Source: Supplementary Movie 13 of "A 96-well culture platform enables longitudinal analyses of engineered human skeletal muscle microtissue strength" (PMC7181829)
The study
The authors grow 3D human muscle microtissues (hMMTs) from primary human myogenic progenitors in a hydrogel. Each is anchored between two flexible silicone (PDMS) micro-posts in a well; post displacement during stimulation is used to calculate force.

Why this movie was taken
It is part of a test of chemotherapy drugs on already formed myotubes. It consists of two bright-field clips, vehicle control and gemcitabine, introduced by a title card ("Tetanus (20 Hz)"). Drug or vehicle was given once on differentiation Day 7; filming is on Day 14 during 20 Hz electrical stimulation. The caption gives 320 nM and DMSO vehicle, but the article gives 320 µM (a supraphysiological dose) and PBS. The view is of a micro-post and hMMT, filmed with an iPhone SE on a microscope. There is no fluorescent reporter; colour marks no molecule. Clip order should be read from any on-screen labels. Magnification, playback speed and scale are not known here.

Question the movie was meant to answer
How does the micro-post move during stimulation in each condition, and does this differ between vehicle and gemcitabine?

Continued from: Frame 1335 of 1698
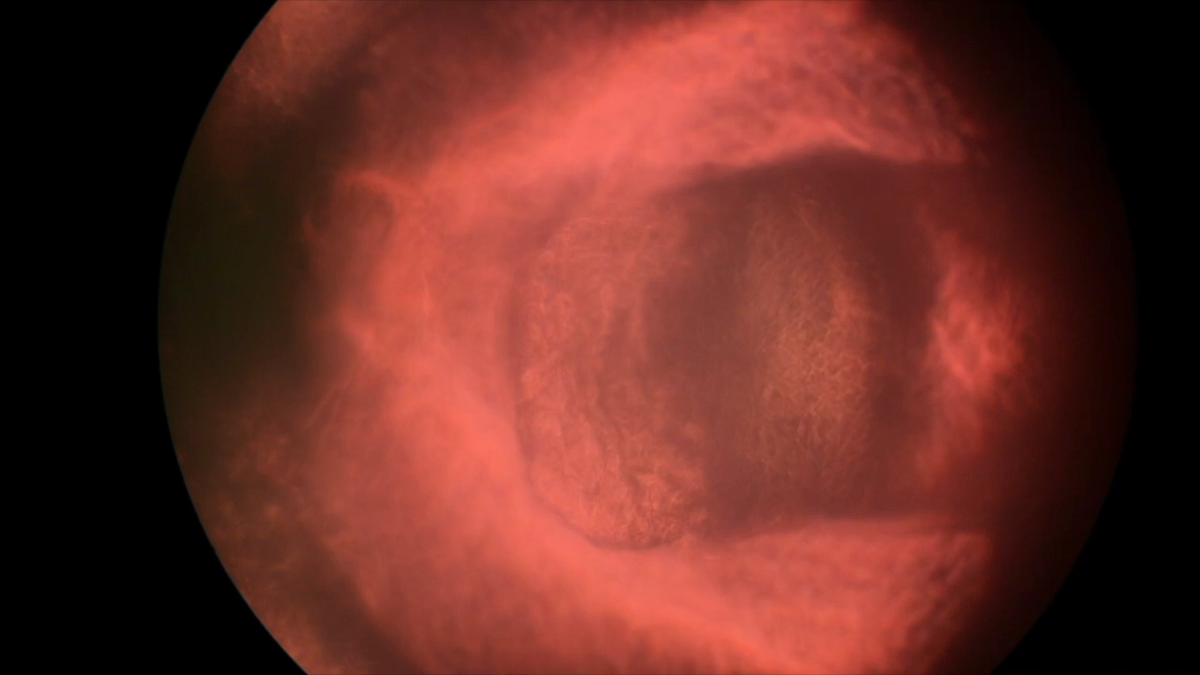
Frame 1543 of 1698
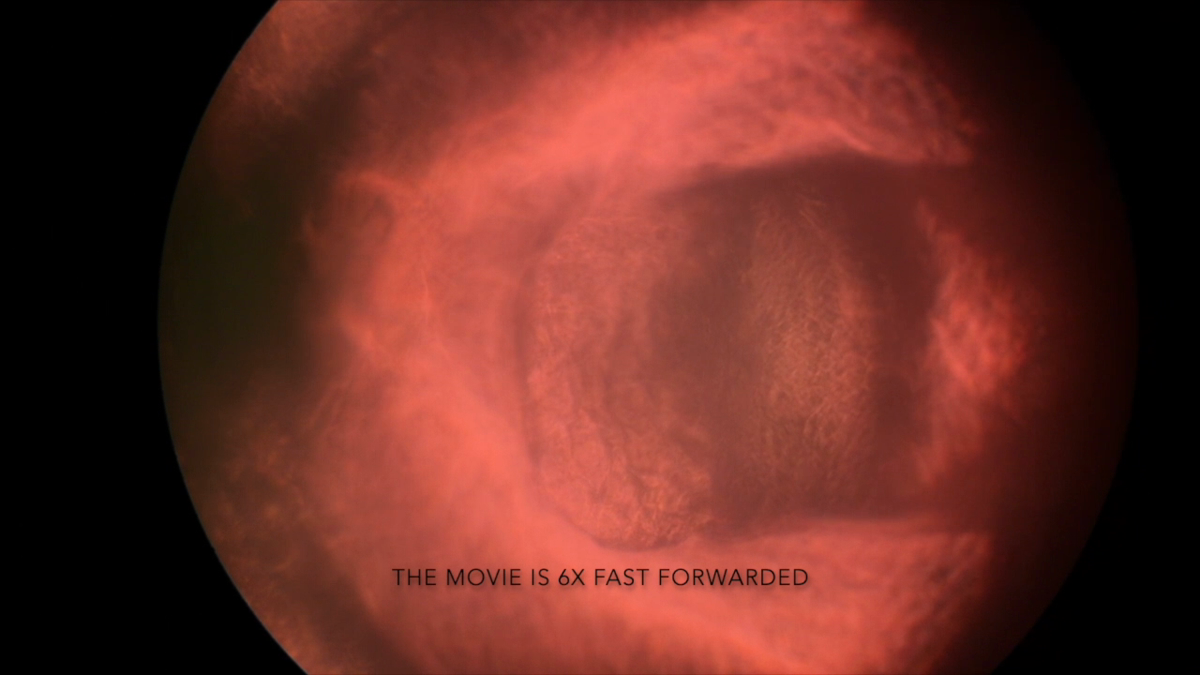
The myotubes given 320 µM gemcitabine contract strongly and relax. After nearly 50 quiet frames, the tissue pulls three times, each time drawing the whole anchor toward the muscle band by about a twelfth of its length while the well rim stays still. In proportion to the anchor, that is about 1.7 times the control's early pulls. Excitation, calcium release and crossbridges must therefore work in many myotubes, so the crumpled anchor surface is not a sign of failed muscle.

This counts against a steady loss of force with dose, so the smaller pulls at 32 µM may reflect tissue variation or post mechanics. A softer post or higher attachment could exaggerate bending here, so greater force is not shown.

The muscle is now part-way through relaxing from its third pull, with about a fifth of that displacement left. Its recoil follows nearly the same course as the control's, half complete about 12 frames from the peak, so calcium reuptake and crossbridge detachment are not visibly slowed. Between bouts the anchor comes back to within about 5% of the pull. The third pull is about 6% below the second, the first sign of declining force.

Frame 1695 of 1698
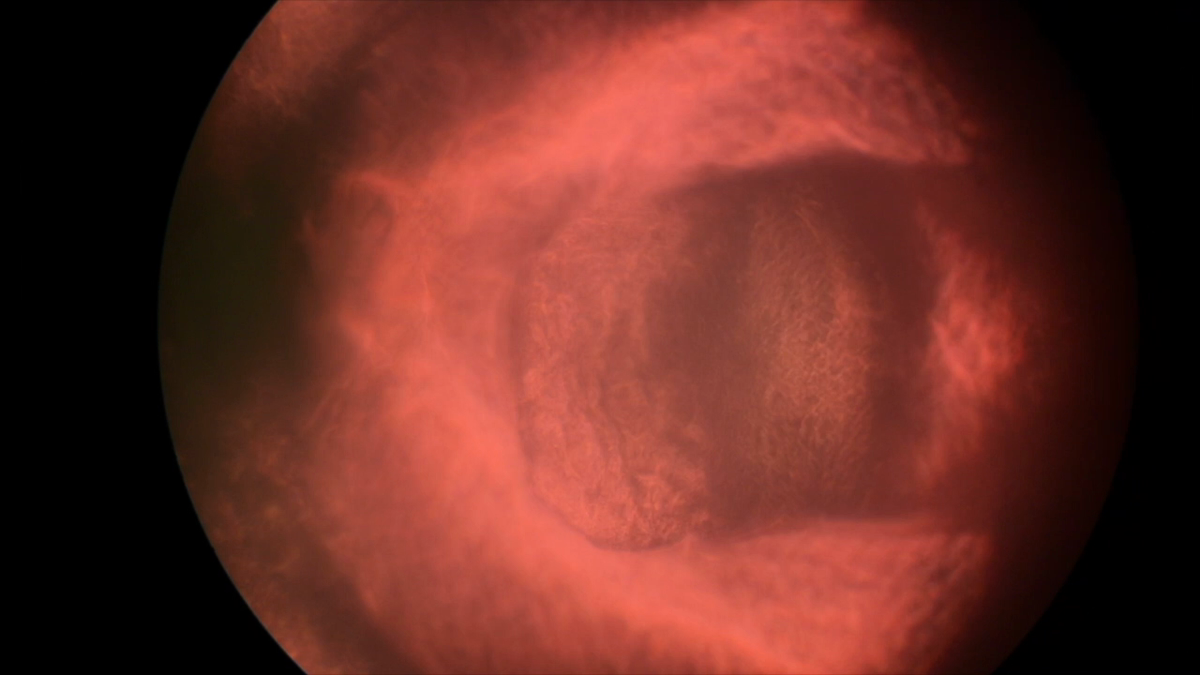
The myotubes given 320 µM gemcitabine keep pulling hard and relaxing to the end, with force declining from bout to bout. The third pull finishes relaxing, then the anchor is drawn toward the muscle band twice more, by about a thirteenth and then a fourteenth of its length, and recoils smoothly each time. It finishes about 6% of the last pull short of its first outline, partly through slight movement of the view, so there is no lasting contracture. With each pull a dark fold opens across the anchor face on the side away from the muscle and then flattens with recoil, probably because the post tilts and the tissue on it buckles.

The fifth pull is about a sixth weaker than the first two. The control lost nearly a quarter over five bouts and the 32 µM tissue about a fifth, so the drug does not visibly hasten this decline, which probably reflects incomplete recovery between trains. The bouts also last about the same time in all three tissues, as expected of a shared stimulus.

Across the three tissues, bending does not fall steadily with dose: 32 µM is weakest and 320 µM exceeds the control. That fits non-dividing myotubes tolerating a DNA-synthesis inhibitor, but one tissue per condition, with post stiffness and attachment height unknown, cannot establish a drug effect or its absence.

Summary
Each human muscle microtissue pulls on a flexible silicone post. In skeletal muscle generally, 20 Hz pulses release calcium faster than it is cleared, so crossbridge force sums into a tetanus. The post's elasticity then re-extends the muscle as calcium is pumped back.

The movie holds three clips: vehicle control (from frame 361), 32 µM gemcitabine (from about 877) and 320 µM (from about 1335). Each tissue lies still at first, then makes five sustained pulls along the muscle axis. Every pull rises fast, creeps upward for about 25 frames and is released abruptly. Pulls start at about a twentieth of the anchor's length in the control, a twenty-eighth at 32 µM and a twelfth at 320 µM.

All three tissues lose force over the five bouts: by nearly a quarter in the control, about a fifth at 32 µM and about a sixth at 320 µM. Relaxation stays prompt throughout. No stimulus marker is visible, but the quiet lead-in and similar bout lengths in three separate tissues make evoked 20 Hz trains much the likelier cause; the study's tracking movie likewise shows five evoked tetani.

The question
The movie answers how the posts move. In every condition the post is drawn toward the muscle, held and released: control in frames 410–755, 32 µM in 919–1211, 320 µM in 1381–1695. The size differs, but not in step with dose. Relative to anchor length, the first pull is about 0.7 of the control's at 32 µM and about 1.7 times it at 320 µM, the dose given in the article. Gemcitabine therefore did not abolish contraction, and the time course and decline are similar with and without it. This agrees with the movie's title, which says force is unaffected. Whether force itself changed is not shown: there is one tissue per condition, and post stiffness and attachment height are unknown. Control tissues in the study's other movies first pull by about a seventeenth (IGF-1 movie) to a sixth (irinotecan movie) of the anchor's length, a range wide enough to contain the 320 µM tissue. Resting pull before stimulation was not measured.

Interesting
First, the weakest pull came at the middle dose. Given how widely control tissues differ, this is probably tissue variation or post mechanics; a true non-monotonic drug response seems unlikely. Replicate tissues across doses, with calibrated posts, would test it. Confidence is high that these clips differ, low that the drug is the cause.

Second, force declined over the five bouts in all three tissues although the bouts lasted about as long. Incomplete recovery between trains, in excitation, calcium release or crossbridge force, would explain it. Control tissues in the irinotecan and IGF-1 movies decline too, by about an eighth and a third, so it is not a drug effect. Calcium imaging with longer rests would separate the causes. Confidence in the decline is high, in its mechanism low.

Third, both treated tissues ended about 6% of the last pull short of their first outline, whereas the control returned fully. Residual tension from slow late calcium reuptake is possible, but slight movement of the view accounts for part of it, and the control in the IGF-1 movie has a similar tail. Longer recordings after the last train, in replicates, would test it. Confidence that it reflects the drug is low.

